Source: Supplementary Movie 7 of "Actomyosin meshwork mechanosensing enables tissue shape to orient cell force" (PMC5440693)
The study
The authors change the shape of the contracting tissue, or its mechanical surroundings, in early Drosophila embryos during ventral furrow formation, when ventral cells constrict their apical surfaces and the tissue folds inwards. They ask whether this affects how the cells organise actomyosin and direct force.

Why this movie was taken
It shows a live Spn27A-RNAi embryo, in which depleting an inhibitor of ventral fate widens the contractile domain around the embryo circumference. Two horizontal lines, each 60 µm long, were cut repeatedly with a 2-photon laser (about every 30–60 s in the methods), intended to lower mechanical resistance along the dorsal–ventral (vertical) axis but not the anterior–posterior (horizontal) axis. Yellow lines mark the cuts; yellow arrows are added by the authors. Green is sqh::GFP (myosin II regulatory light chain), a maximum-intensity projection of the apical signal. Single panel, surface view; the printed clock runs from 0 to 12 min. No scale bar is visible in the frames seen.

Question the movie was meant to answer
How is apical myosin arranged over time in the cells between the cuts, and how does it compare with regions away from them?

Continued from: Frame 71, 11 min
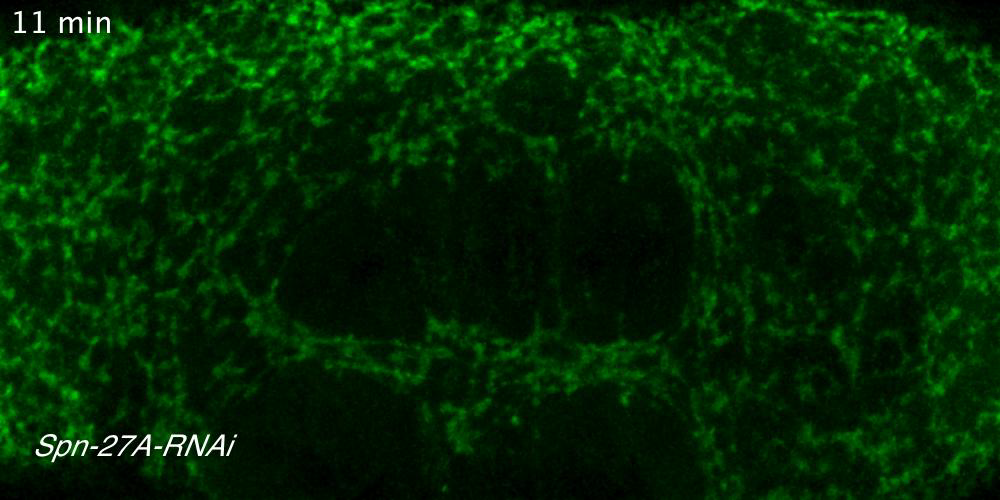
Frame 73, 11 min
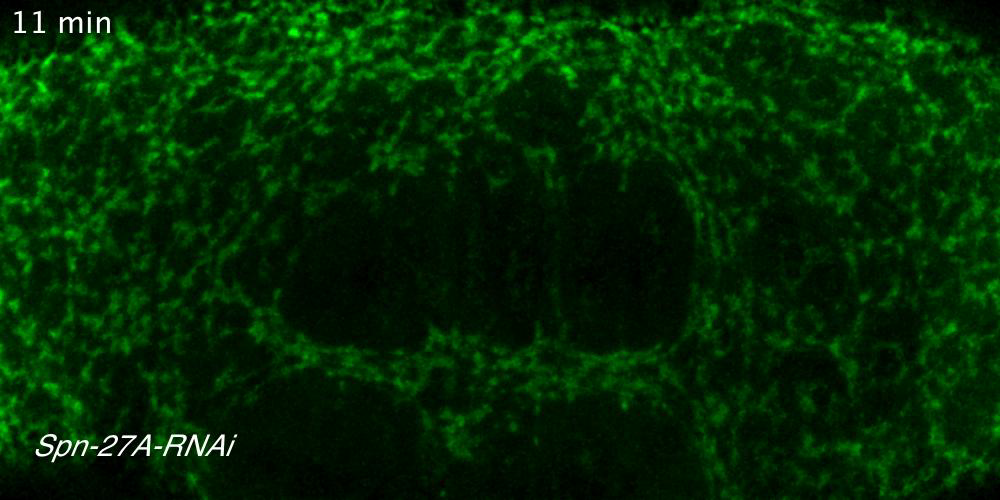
The strip between the cuts keeps its anterior–posterior myosin bias and again moves with its surroundings. Both margins, the cortex across the trailing gap and the uncut cells beside the strip shift by similar amounts, so this is tissue-wide motion and the gap keeps its width. At the two-stranded end, the nearly straight trailing strand loses definition and the pair becomes a shorter, patchier bundle, while the other end stays cross-linked. Dorsal–ventral lines still span the trailing gap.

The clearer change is in intact cortex around that gap. At one end, fine strands curving past its edge resolve into several near-parallel dorsal–ventral lines. At the other, the oblique strands beside its corner persist and look longer, so this path is more stable than the earlier transient ones. Across the gap from the strip, the myosin edge of a dim, cell-sized area breaks down as Sqh::GFP beyond it joins into an arc. Together these fit tension routed around the opening, though wound-driven assembly could contribute. Farther away, clusters rearrange without a strong shared orientation.

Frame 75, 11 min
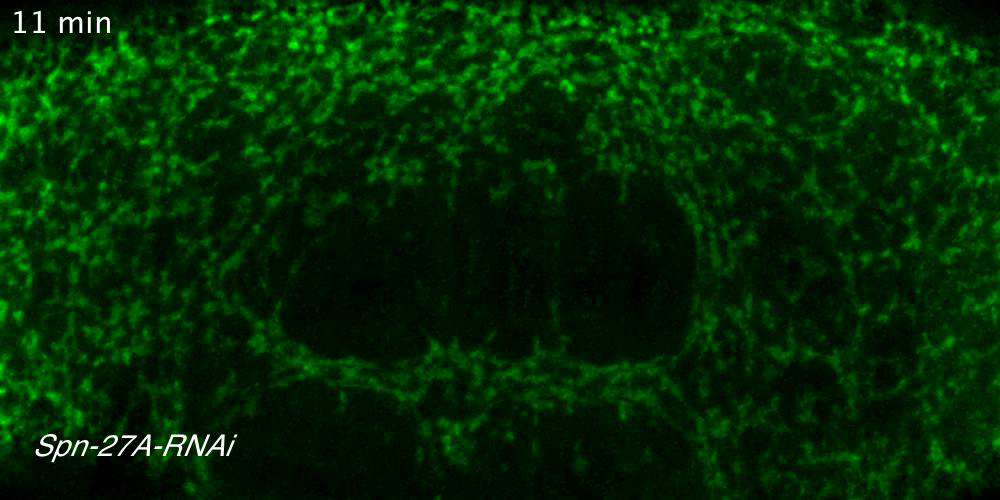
The strip between the cuts keeps its anterior–posterior myosin bias and slides again with the tissue around it. The cortex across the trailing gap moves as far as both margins do, so the gap keeps its width. The end that had become a patchy bundle recovers: Sqh::GFP there rejoins into longer, closely spaced strands that run into the cross-linked middle. This is another case of the bias outlasting its strands.

Of the dorsal–ventral lines across the trailing gap, one or two weaken while the strongest holds its contrast, and short spurs still raise the strip's margin into peaks. Residual coupling therefore probably persists.

At that same end, intact cortex now curves around the gap in several thin arcs, more clearly than before. The near-parallel dorsal–ventral lines at the opposite end persist. Both fit tension routed around the opening, or a wound response. The arc beyond the dim, cell-sized area breaks into coarse clusters, so it was transient. Distant cells remodel their clusters without a strong shared orientation.

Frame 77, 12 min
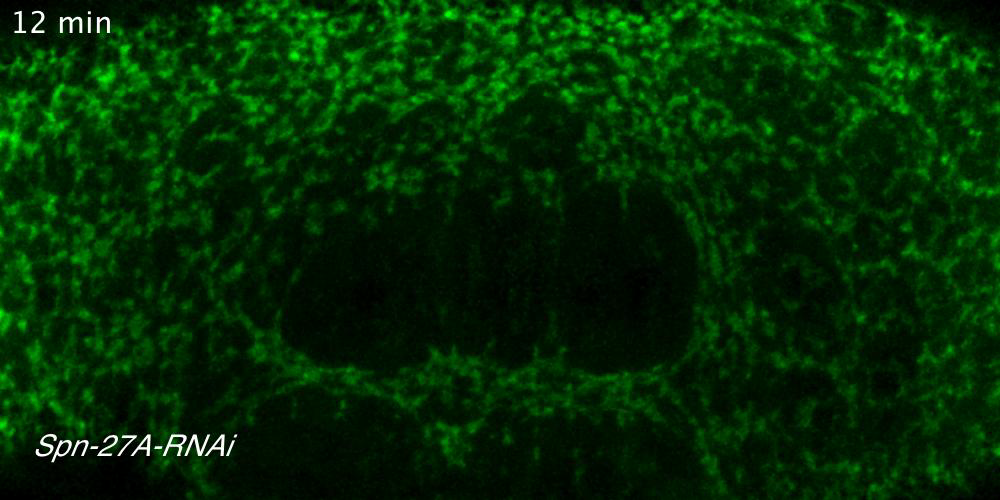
The strip between the cuts keeps its anterior–posterior myosin bias as it slides on with the surrounding tissue; the cortex across the trailing gap moves equally, so the gap does not widen. Its strands are less distinct than a moment ago, blending into a cross-linked band, but they still run mainly along the strip. Short spurs and thin dorsal–ventral lines remain at the trailing gap, the strongest line now fainter, so weak coupling may survive.

Cortex at the two ends of that gap behaves differently. At one end, the outer thin arcs first sharpened, then broke into short pieces, while the innermost strand along the gap's edge stays. At the other, the near-parallel dorsal–ventral lines persist along the curved edge. A sustained tension path probably stabilises myosin better there, though wound-driven assembly remains possible.

Distant cells keep abundant Sqh::GFP in a branched network that, beside the strip, leans slightly dorsal–ventral if anything. By 12 min, the anterior–posterior bias therefore remains local to the strip, supporting a mechanical influence on alignment without excluding injury.

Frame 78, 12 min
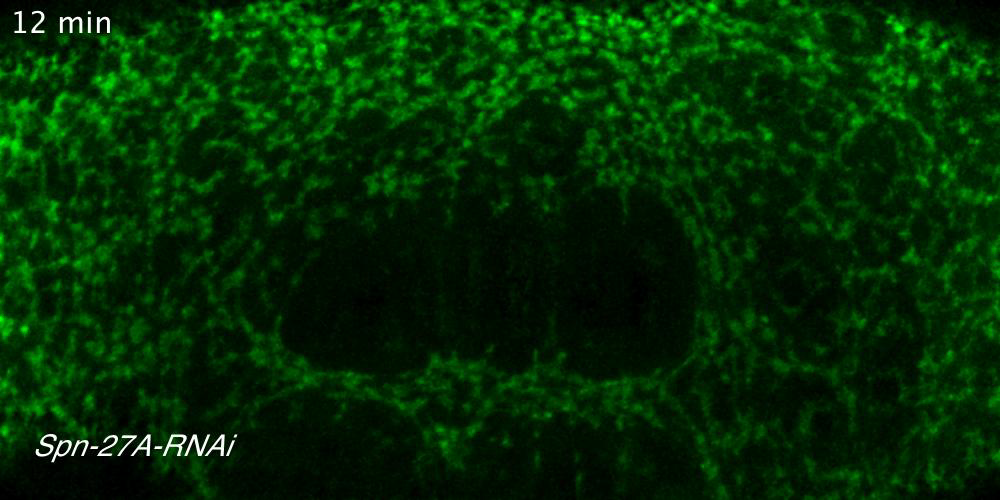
The strip between the cuts keeps its anterior–posterior myosin bias and goes on sliding with the rest of the tissue. The strip and the cortex across the trailing gap move together by nearly 1 µm, at about their recent speed, so the gap neither opens nor closes and the motion says little about release. Sqh::GFP along the strip still forms short, closely spaced strands joined by cross-links. Spurs still raise the trailing margin into peaks, and thin dorsal–ventral lines remain in the gap, so weak coupling probably survives.

At the end of that gap where the outer arcs broke up, cells faintly reconnect some pieces into curves along its edge, so that path seems to be rebuilt repeatedly. The near-parallel dorsal–ventral lines at the other end persist, still consistent with tension routed around the opening or with a wound response.

Beyond the rebuilt arcs, cells rearrange clusters and short links without gaining a strong shared orientation, so the strip's bias remains local.

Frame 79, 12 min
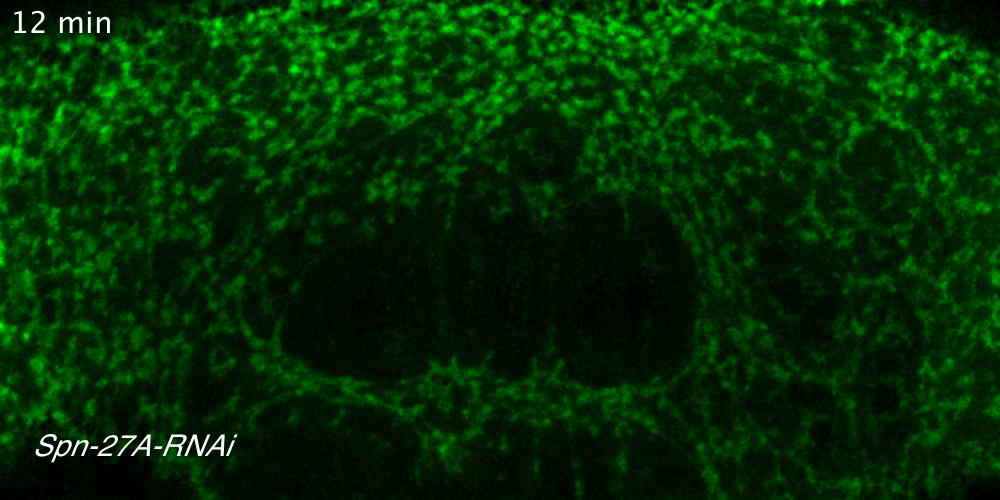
The strip between the cuts moves about 1 µm further with the surrounding tissue and keeps its mainly anterior–posterior myosin bias. The cortex across the trailing gap moves by the same amount, so the gap keeps its width. Short spurs and thin dorsal–ventral lines remain there, so weak coupling may survive.

At the end of the gap where arcs were being rebuilt, cells now join the pieces into clearer curved strands that run around the corner into the strip's margin. This supports repeated rebuilding of a path that links the strip to intact tissue and probably carries tension around the opening, although wound-driven assembly would look similar. Just outside this corner, Sqh::GFP gathers into a small ring. The near-parallel dorsal–ventral lines at the opposite end persist.

Beyond the rebuilt arcs, cells exchange and reshape coarse Sqh::GFP clusters without aligning them. Continued myosin turnover there still produces no strong shared orientation, so the strip's bias stays local.

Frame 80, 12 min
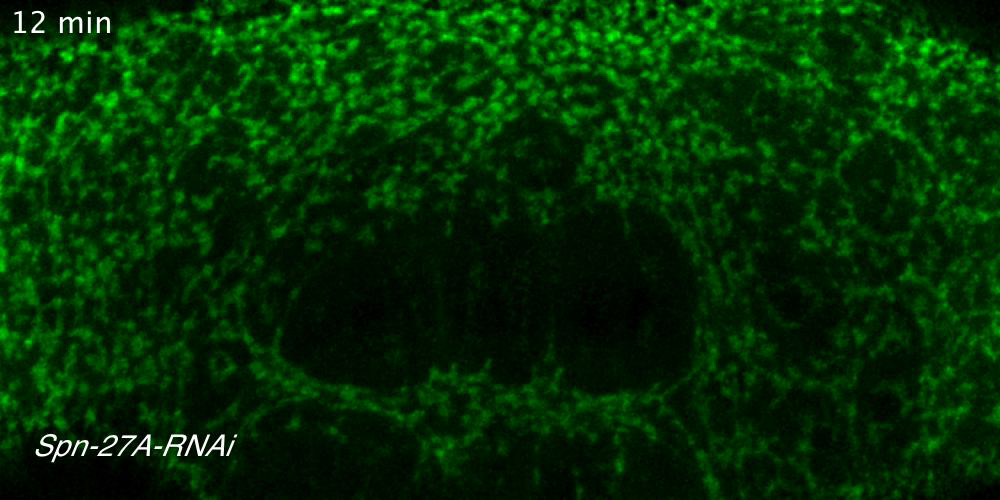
The strip between the cuts keeps its mainly anterior–posterior myosin bias while it and the cortex across the trailing gap slide together by about another micrometre. Its strands lose some definition and blend into a cross-linked band. Short spurs persist on the trailing margin, and the dorsal–ventral lines across that gap are faint but no weaker than a moment ago, so residual coupling may persist.

At the rebuilt corner, the outer curved strands break into pieces while the strand entering the strip's margin remains, so only the innermost part of that path is stable. The small ring of Sqh::GFP nearby closes more fully, much like those seen in the strip earlier. The near-parallel lines at the opposite end persist.

Beyond the broken arcs, most clusters hold their places relative to one another while changing shape, without a strong shared orientation. Cells there have abundant myosin but no anterior–posterior bias, so the alignment remains local. This favours a mechanical influence, although wound-driven assembly at the margins is not excluded.

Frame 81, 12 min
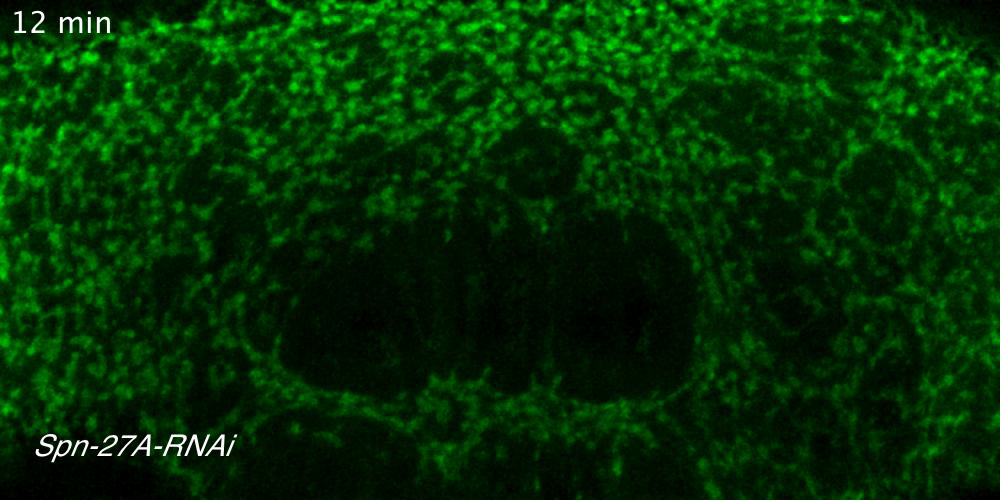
The strip between the cuts, the cortex across the trailing gap and distant clusters all slide in the same direction by about 1.2 µm, so this remains tissue-wide or whole-embryo motion, now slightly faster than a minute ago. The gap gains no width, and such shared motion cannot show whether release and resistance are in balance. The strip keeps its mainly anterior–posterior bias, with cross-links and short spurs along its margin.

At the rebuilt corner, the small Sqh::GFP ring opens slightly but survives, while the innermost curved strand still runs into the strip's margin, which supports that part of the path being the most stable. The near-parallel dorsal–ventral lines at the opposite end hold their orientation and contrast.

In the cells away from the cuts, most clusters move together while changing shape. A few fine dorsal–ventral lines sharpen among them and the network beside the strip leans weakly that way, but it shows no anterior–posterior bias, so that alignment remains local to the strip.

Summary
Toll signalling gives ventral cells their fate and, through Rho1, drives pulsed myosin II assembly on apical actin. Adherens junctions link these networks across cells. Spn27A depletion widens this domain. At 0 min, Sqh::GFP was diffuse with scattered clusters. Six cuts, about every 50 s, are marked up to roughly 4.7 min; none is marked or detectable later. Clusters multiplied by 3 min and began joining between the cuts at 4 min, as the two bands opened by some 3–5 µm. From 6 to 9 min strands there became mainly anterior–posterior, though individual strands formed and broke. Between marked strands at its two ends, the strip's width fell from 14 and 9 µm at 7 min to about 60% of that at 10 min and 45% at 12 min, while its length fell only about 14%. Away from the cuts, myosin became denser and stayed branched.

From about 7 min the strip also slid toward one cut, but the uncut tissue beside it slid with it, and from 9 min the cortex across the gap did too. That movement is tissue-wide flow or rolling of the embryo. It is not evidence of unequal release.

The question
The movie answers it partly. On an orientation index (1 = fully anterior–posterior, −1 = fully dorsal–ventral), the strip went from about 0 before cutting to 0.18 at 6 min and 0.25–0.3 from 9 to 12 min, without fading at the end. Uncut tissue beside it held abundant myosin but stayed near 0, then leaned weakly dorsal–ventral (about −0.1 to −0.2). This supports lower dorsal–ventral resistance biasing myosin along the stiffer axis. The answer stays partial for four reasons. The alignment sits mostly in the strands at the wounded margins near the strip's ends (0.2–0.7), while the cortex between those strands is close to unaligned and mid-strip shows no bias. Lines across the bands suggest incomplete release. Bleaching affects the signal. And this is one embryo without an uncut control in the same movie; an uncut Spn27A embryo from the same study shows mostly cell-centred patches with a slight anterior–posterior lean of its own, so the flanks are the fairer comparison.

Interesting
First, myosin curves around the gap's ends, with persistent near-parallel dorsal–ventral lines at one end (index about −0.45 at 11–12 min) and rebuilt arcs at the other. It may follow tension routed through intact tissue or be a wound response. I am sure of the pattern and unsure of the cause. Small test cuts across these strands would measure recoil, and Rho1 and calcium sensors would test for wound signalling.

Second, rounded, myosin-poor areas, roughly one or a few cells across, persist in the contracting tissue; one beyond the trailing gap is visible at 10, 11 and 12 min. Some larger, myosin-poor cells also appear in the uncut Spn27A embryo, so cutting may not be needed to make them. They could be cells stretched by their neighbours, or cells that fail to activate myosin. A membrane marker with a Rho1 sensor would separate these explanations.

Third, thin dorsal–ventral lines span the depleted bands, about 4–7 µm apart, and several remain detectable to the end. In a companion cut embryo with labelled membranes, the cut bands are not holes: they hold cells with outlined membranes, large apices and little myosin, many elongated dorsal–ventrally. The lines here are therefore probably borders of stretched cells, which may still bear load. E-cadherin imaging, then cutting single lines, would test this.

